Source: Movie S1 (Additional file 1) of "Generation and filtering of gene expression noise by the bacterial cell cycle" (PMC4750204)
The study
The authors follow single Escherichia coli cells by time-lapse microscopy, measuring cell size and the fluorescence of chromosomally encoded reporter proteins, to ask how the cell cycle relates to cell-to-cell variation in protein production rate and concentration.

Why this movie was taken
It is an example of the raw recordings behind the measurements. Strain MG22 (derived from MG1655) carries yfp and cfp in its chromosome under a lac promoter, fully induced with 200 µM IPTG. Cells are on a polyacrylamide gel pad with M9 minimal medium plus 0.1 % maltose at 37 °C. Left panel: phase contrast, used to outline cells and measure length. Right panel: YFP fluorescence of the same field; brightness reports the YFP in the cells. CFP is not shown. The movie covers 12 h 40 min in 66 frames; no clock is printed. That suggests about 11.7 min per frame, matching the stated fluorescence interval (about every 7 loops of 100 s). Scale bar 5 µm.

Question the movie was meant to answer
How do the cells grow and divide over time on the pad, and what does the YFP signal in them look like meanwhile?

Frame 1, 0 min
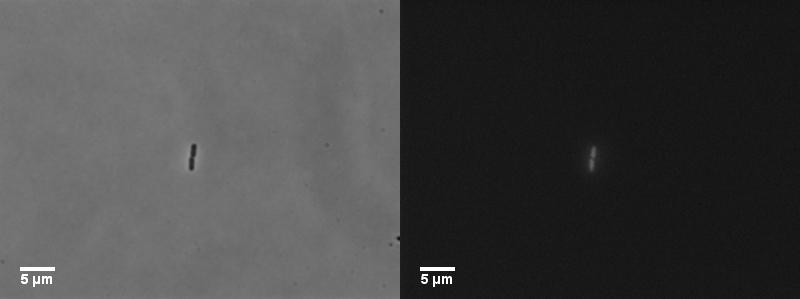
The system is a founder pair of *E. coli* that should grow into a colony on the gel pad, living on maltose, a carbon source that supports only moderate growth. A rod elongates by inserting new wall along its sides while it copies its chromosome, then FtsZ organises a septum at midcell and splits it into two similar daughters. IPTG keeps the LacI repressor off the lac promoter, so yfp should be transcribed throughout. YFP is generally stable in *E. coli*, so its concentration reflects a balance between production and dilution by growth. Replicating the gene doubles its copy number partway through the cycle, which could raise the production rate; the experiment asks how such cell-cycle events contribute to differences between cells.

Here, a mother has apparently just divided or is finishing division. Two short rods, each about 2 µm long, lie end to end with a sharp constriction and a slight kink between them. YFP fills both but drops at the junction, as expected if a septum separates the cytoplasms, though blur cannot rule out a last narrow connection. Both are similarly bright, consistent with sisters that inherited the same cytoplasmic pool. The promoter is therefore already active; one frame cannot show growth or production rate.

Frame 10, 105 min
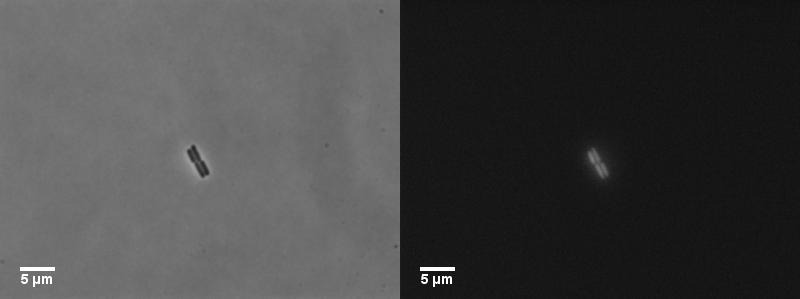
The two sisters have completed almost a full cell cycle and are dividing, nearly in step, into what looks like four cells. By 12 min they had already gone from end to end to side by side, so the first septum had fully split. The move itself falls between frames. On agar, *E. coli* daughters commonly slide alongside each other at the first division (PMC2818839), and stronger adhesion at the old poles puts tension on the dividing pair (PMC5856753); something similar probably happened here.

Each rod then lengthened from about 2 to 4 µm at almost constant width, as expected from wall insertion along the sides. Midcell constrictions are visible by 94 min, and by 105 min YFP dips at both, implying septa that are closing or closed. This cycle therefore takes roughly 95-105 min, a moderate pace that fits maltose. The sisters' synchrony probably reflects their common birth and similar size.

YFP brightness did not fall while length doubled; it rose by roughly a quarter, so synthesis at least kept up with dilution. Much of the rise is probably glow from the neighbouring rod, and the cells' own concentration may have risen by only about a tenth.

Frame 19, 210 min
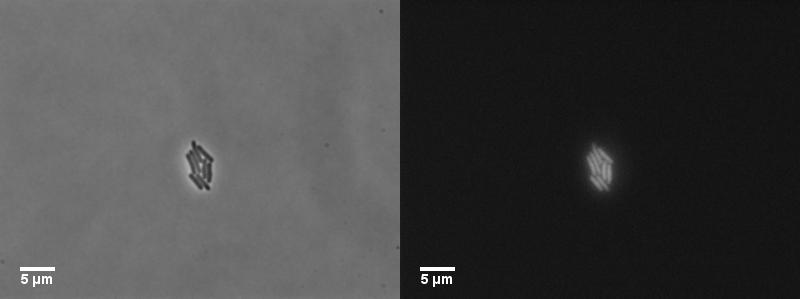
The four daughters have completed another cycle and now form a compact patch of about eight rods, so the colony is growing exponentially. After lengthening past one another into a staggered chain by 164 min, all four lineages had divided by 175 min, and the new rods have been elongating since. This cycle took roughly 60–70 min. The 95–105 min I gave earlier therefore fits only the first cycle, which was probably slowed by adaptation to the pad.

At division the chain, about 8 µm long, shortened to about 6 µm as daughters folded alongside each other. Opposing growth probably strains the chain, and splitting septa let the rods pivot, while adhesion or pad pressure holds them together. Near-synchrony persists after two divisions, so cycle times have varied little so far.

YFP stays similar among cells and did not dim as cell number doubled, so production kept pace with faster dilution. The slightly brighter patch after folding may be glow from packed neighbours.

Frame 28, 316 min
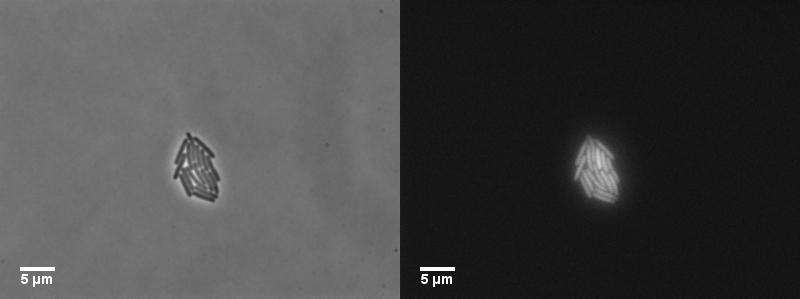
The lineages have passed through a third round of division and some have entered a fourth, taking the colony from eight rods to roughly twenty, while its area grew about 2.5-fold, a doubling time near 80 min. New cell boundaries appear from about 222-234 min, and about sixteen rods are present between 246 and 269 min. This cycle therefore took roughly 50-95 min depending on the lineage, close to the second cycle and quicker than the first, which keeps adaptation to the pad a reasonable guess for that slow start. Divisions are now spread over about 45 min, as expected when small differences in growth and birth size accumulate, though crowding blurs exact timing.

Elongating rods push against one another, and new daughters pivot into free space: one hinges out from the flank between 269 and 281 min, then lies along the edge, while rods at the far end fan sideways.

YFP remains high throughout, so synthesis still offsets dilution. One interior rod is brighter than its similarly packed neighbours from about 269 min onward, by roughly 30% by 304-316 min. It probably holds more YFP through uneven production or partitioning, although tilting or overlap could also brighten it.

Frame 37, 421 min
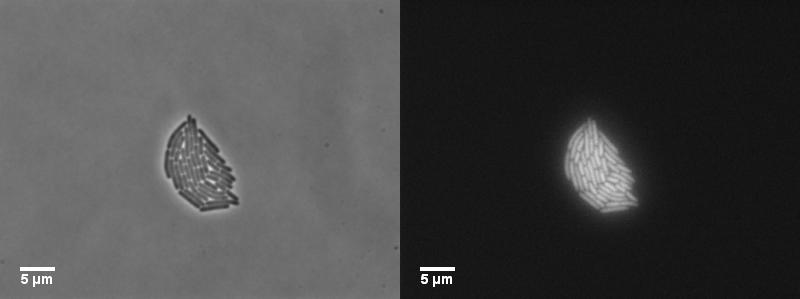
The colony has roughly doubled again in area and now holds about fifty tightly packed rods. Growth stays close to exponential but has become slower: the doubling time is now near 98 min, against about 75-80 min between 105 and 300 min. Cell number slows in step with area. In *E. coli* microcolonies under agarose, area growth drops when rods start a second layer (PMC4208374), but here the rods stay resolved as one layer, so slower cell growth fits better; crowding, nutrients or the pad could each be responsible. New cell boundaries appear by 327-351 min and again between 398 and 421 min. Long rods lie beside short newborns, so divisional synchrony is largely lost.

The gap inside the upper flank has mostly closed by 351 min, and the flank rods become a smooth arc of end-to-end files. Elongation probably presses neighbours parallel. On the opposite, lower side, rods turn across one another and open small gaps between 398 and 421 min, suggesting that files buckle under the growth pressure.

The brighter interior rod divides at about 327-339 min into two daughters that both stay brighter than their neighbours, as expected if they shared its YFP. Their excess shrinks through about 386-398 min and is gone by 409-421 min, probably diluted toward the average. The rise in overall brightness is partly neighbours' glow.

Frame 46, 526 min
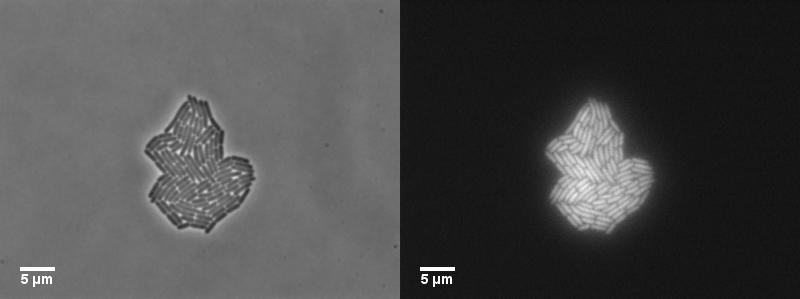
The colony has roughly doubled in area again, to around 110 rods, so growth continues exponentially at about 100 min per doubling, the slower pace it settled into after about 300 min. The main change is mechanical. By 456-468 min, midcolony rods lie side by side in ranks, their ends nearly in register. The smooth flank arc then kinks where two ranks meet, and by 491-526 min the ranks tilt in opposite directions, making a chevron with an outward corner and a notch. On the opposite flank, another notch deepens as a lobe of rods grows outward.

Growing files probably accumulate compression along their length and give way at end-to-end junctions, which are weaker hinges than the stiff rods. The buckling I inferred on the lower side has thus reached the arc, while the crossed rods there have largely realigned.

YFP persists in every visible lineage, and mean brightness rises only slightly, so production now roughly balances dilution. The brighter interior probably reflects neighbours' glow, though local overlap or higher YFP is possible.

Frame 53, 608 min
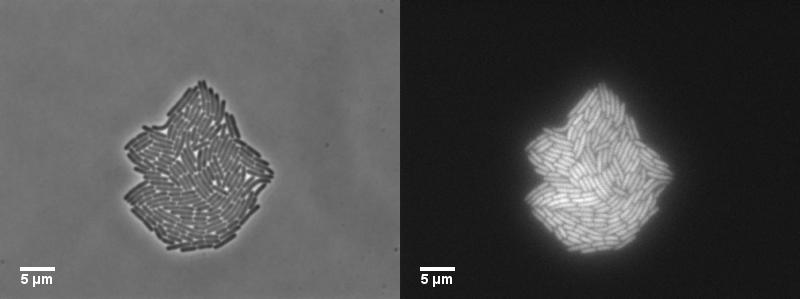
The colony keeps growing exponentially: its area rises roughly 1.75-fold in 82 min, a doubling time of about 100 min, and it now holds about two hundred rods. Growth therefore holds the pace of the last few hours without slowing further. Growth pressure now reshapes the edge. The deep notch beside the outward lobe narrows by 550-561 min and is filled by 585 min as rods on both sides elongate into it. Just above it, a rod at the corner swings outward by 561 min, then lies along the edge by 608 min, probably pushed by growing neighbours. The lobe sharpens into a point, and small gaps open behind it where differently aligned groups meet. The opposite notch, near the chevron, persists.

YFP stays high in every lineage, but a file of adjoining interior rods beside that surviving notch remains brighter than similarly packed neighbours throughout. Glow from neighbours should brighten all packed rods alike, so higher YFP concentration, perhaps inherited among relatives, fits better here, though shared ancestry is untraced and slight overlap remains possible.

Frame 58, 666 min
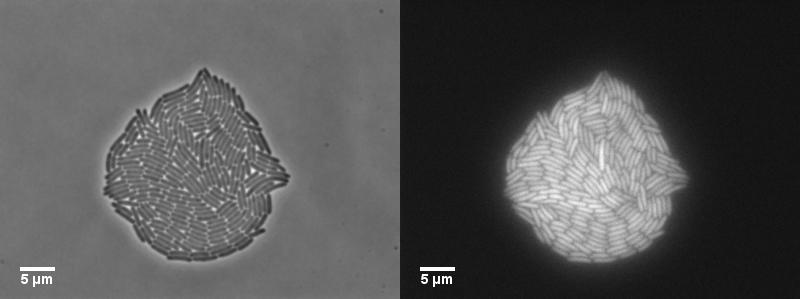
The colony keeps growing at the recent pace, its area rising roughly 1.4- to 1.5-fold in 58 min, and growth pressure now rounds it up. The notch near the chevron narrows by 631 min and is closed by 643 min as the lobes on either side expand into each other. Rods on that flank turn to lie along the edge, probably pressed there from inside. The upper notch shrinks to a small cleft, while the pointed lobe keeps protruding as a splayed bundle with gaps at its base.

One central rod, matched to its brighter neighbours at 608 min, climbs to about 20% above them by 655 min and then levels off, while lengthening from roughly 2 to nearly 4 µm. Part of every rod's signal here is glow, so its own excess is probably larger, perhaps 40%. For a stable protein in cells doubling every 100 min, such a rise over about 45 min needs synthesis at roughly twice the normal rate or somewhat more, which a transient burst could supply. The rod is also darker in phase contrast than most interior rods, and was so before its YFP rose, so a slight tilt or overlap with neighbours remains possible. The bright file persists to 655 min but blends in more by 666 min; elsewhere YFP still keeps pace with dilution.

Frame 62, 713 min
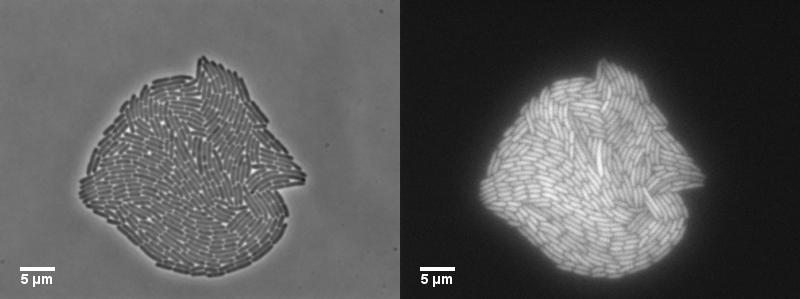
The colony keeps doubling about every 100 min, its area rising roughly 1.35- to 1.4-fold in 47 min. Growth pressure now both smooths and fractures the edge. The small upper cleft fills by about 690 min, but a new step opens beside the protruding top corner. On the opposite flank, the pointed splay lengthens outward as a bundle of nearly parallel rods, and the rods below it bulge separately, deepening a notch between the two groups. Each group probably grows along its own axis, so their boundary opens faster than rods can fill it.

One rod inside the bundle is exceptionally long, about 7 µm at 690 min and 8-8.5 µm by 713 min, with no visible septum, and its YFP is dimmer than in the rods beside it. It has probably elongated without dividing, as a short filament. A phase-dark spot marks its inner pole, perhaps aggregated material or an end tilted out of the layer.

The bright central rod lengthens from about 4 to over 5 µm, close to the colony's pace, with no clear division, while its YFP excess stays level. It remains sharp and distinct, which fits higher YFP concentration better than a steep tilt, although overlap with another rod could hide a septum. Neighbouring rods also differ mildly, suggesting cell-to-cell variation, while overall YFP production still matches dilution.

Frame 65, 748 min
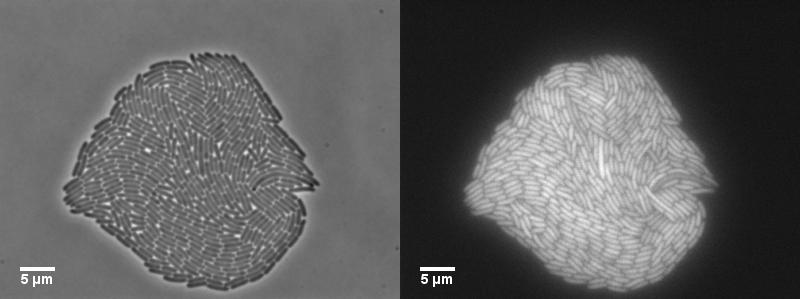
The colony keeps growing near its recent pace, its area rising roughly 1.2- to 1.3-fold in 35 min. Growth pressure evens out the upper edge: by 748 min the ranks beside the protruding corner have expanded level with it, reducing the cleft to a slit. On the opposite flank, the notch narrows as the lower lobe swells against the pointed bundle. The long, dim rod and its neighbours bow into an arc, and the bundle's lowest rod splays away from the tip by 737-748 min, probably because rods held at the base are being bent by growing neighbours. The long rod now spans the bundle from base to tip, about 9-10 µm, still without a visible septum and with a phase-dark spot at each end, so it keeps elongating without dividing.

The bright central rod lengthens only slightly, to about 5.5 µm, less than colony growth predicts, with no clear septum. Its YFP excess does not increase as it slows, so reduced dilution did not create the excess, though it might help preserve it; a hidden septum or overlap remains possible. Two other bright rods, at the notch's inner end and in the upper interior, also keep their rank, suggesting YFP differences that outlast tens of minutes.

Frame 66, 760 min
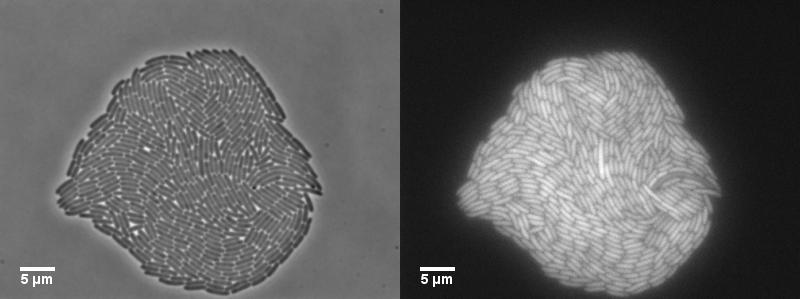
The colony is still growing at its recent pace in this final interval. Its area rises roughly 8% in 12 min, as a doubling time of about 100 min predicts, so it has not slowed further, although it doubled faster, in about 75-80 min, during much of the first five hours. The lower lobe has now swollen against the pointed bundle and nearly closed the notch, while the bundle's splayed lowest rod is pressed back toward its neighbours. The long, dim rod still arches undivided through the bundle. At the opposite corner, ranks of parallel rods push the tip outward by about 1 µm, and small gaps open behind it, probably where differently aligned groups pull apart.

The bright central rod lengthens hardly at all and shows no septum, in line with slowed elongation and delayed division, though overlap could still hide a boundary. Its YFP excess is unchanged.

Over the whole movie, two rods have become roughly 450-500, about eight doublings. YFP remains high in every visible lineage, so synthesis has offset repeated dilution, while mild cell-to-cell differences persist. Linking those to the cell cycle requires tracked single cells.

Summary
Each *E. coli* rod elongates at nearly constant width, constricts at midcell and splits into two similar daughters. Fully induced *lac*-promoter *yfp* replaces the protein that growth dilutes. A newly divided, or nearly divided, founder pair at 0 min divided almost in step by 105 min and again by about 175 min. About sixteen rods were present by 246-269 min and twenty by 316 min, with divisions already less synchronous, then about 110 by 526 min. By 760 min there were roughly 450-500, about eight doublings. After a slow first cycle the colony doubled in about 75-80 min, then slowed at around 300 min to a steady 100 min or so. The movie does not show why.

Rods pushing on one another organised the colony. Daughters folded side by side early on, and aligned ranks formed by 456-468 min. The flank then kinked into a chevron by 526 min. Notches later opened and filled, as near 643 min, while a pointed bundle protruded by 713 min and was nearly engulfed by 760 min. YFP persisted in every visible lineage, with a few rods conspicuously brighter and one long rod dimmer late on.

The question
The movie answers the question partly. It clearly shows rods elongating from about 2 to 4 µm and dividing (0-105 min), then near-exponential colony growth at two successive paces (before and after about 300 min). YFP is present throughout and dips at forming septa (0 and 105 min). Most neighbours differ only mildly, but a few rods stand out (316, 713 and 760 min). Average brightness roughly triples before levelling off. Most of that is probably glow from the growing mass of neighbours: allowing for it, the cells' own YFP signal rises about 1.4- to 1.6-fold by 350-430 min and then stays level or falls slightly. Synthesis therefore at least offset dilution. The size of the rise depends on the glow correction. The movie alone does not show how production rate changes through the cell cycle; that needs tracked lengths, corrected fluorescence and many cells.

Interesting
1. The bright central rod climbs from its neighbours' level at 608 min to about 20% above them by 655 min while it is still elongating, then holds that excess as elongation nearly stops at about 5.5 µm (748-760 min), with no visible septum. A burst of synthesis roughly twice normal could explain this; slowed dilution alone does not, because the excess came first. Confidence is low to moderate, since the rod also looks darker in phase contrast and overlap or a hidden septum could mimic it. Membrane stain, z-stacks and the CFP channel would help: a matching CFP rise would favour a shared cause over a *yfp*-specific burst.

2. An early interior rod about 30% brighter than its neighbours (304-316 min) divides at 327-339 min into two bright daughters, whose excess fades by about 409-421 min. This looks like a YFP excess shared at division and diluted within about one generation. Confidence is moderate. Adjoining rods that stay bright together at 608-655 min may be a similar family, but their ancestry is untraced. Lineage tracking could compare sisters and cousins with unrelated neighbours.

3. A rod in the pointed bundle reaches about 9-10 µm by 748-760 min without a visible septum, carries phase-dark spots at its ends and is dimmer in YFP than the rods beside it. It may be a filament with impaired division and weaker expression. I am fairly confident that it is undivided, less so about why. DNA and FtsZ labels would test for a division block.

4. The chevron (526 min) and pointed bundle (713 min) suggest that aligned groups buckle at end-to-end junctions under growth pressure. I am fairly confident that growth drives this, less so about the hinges. Changing pad stiffness, adhesion or cell length should shift when and where buckling occurs.

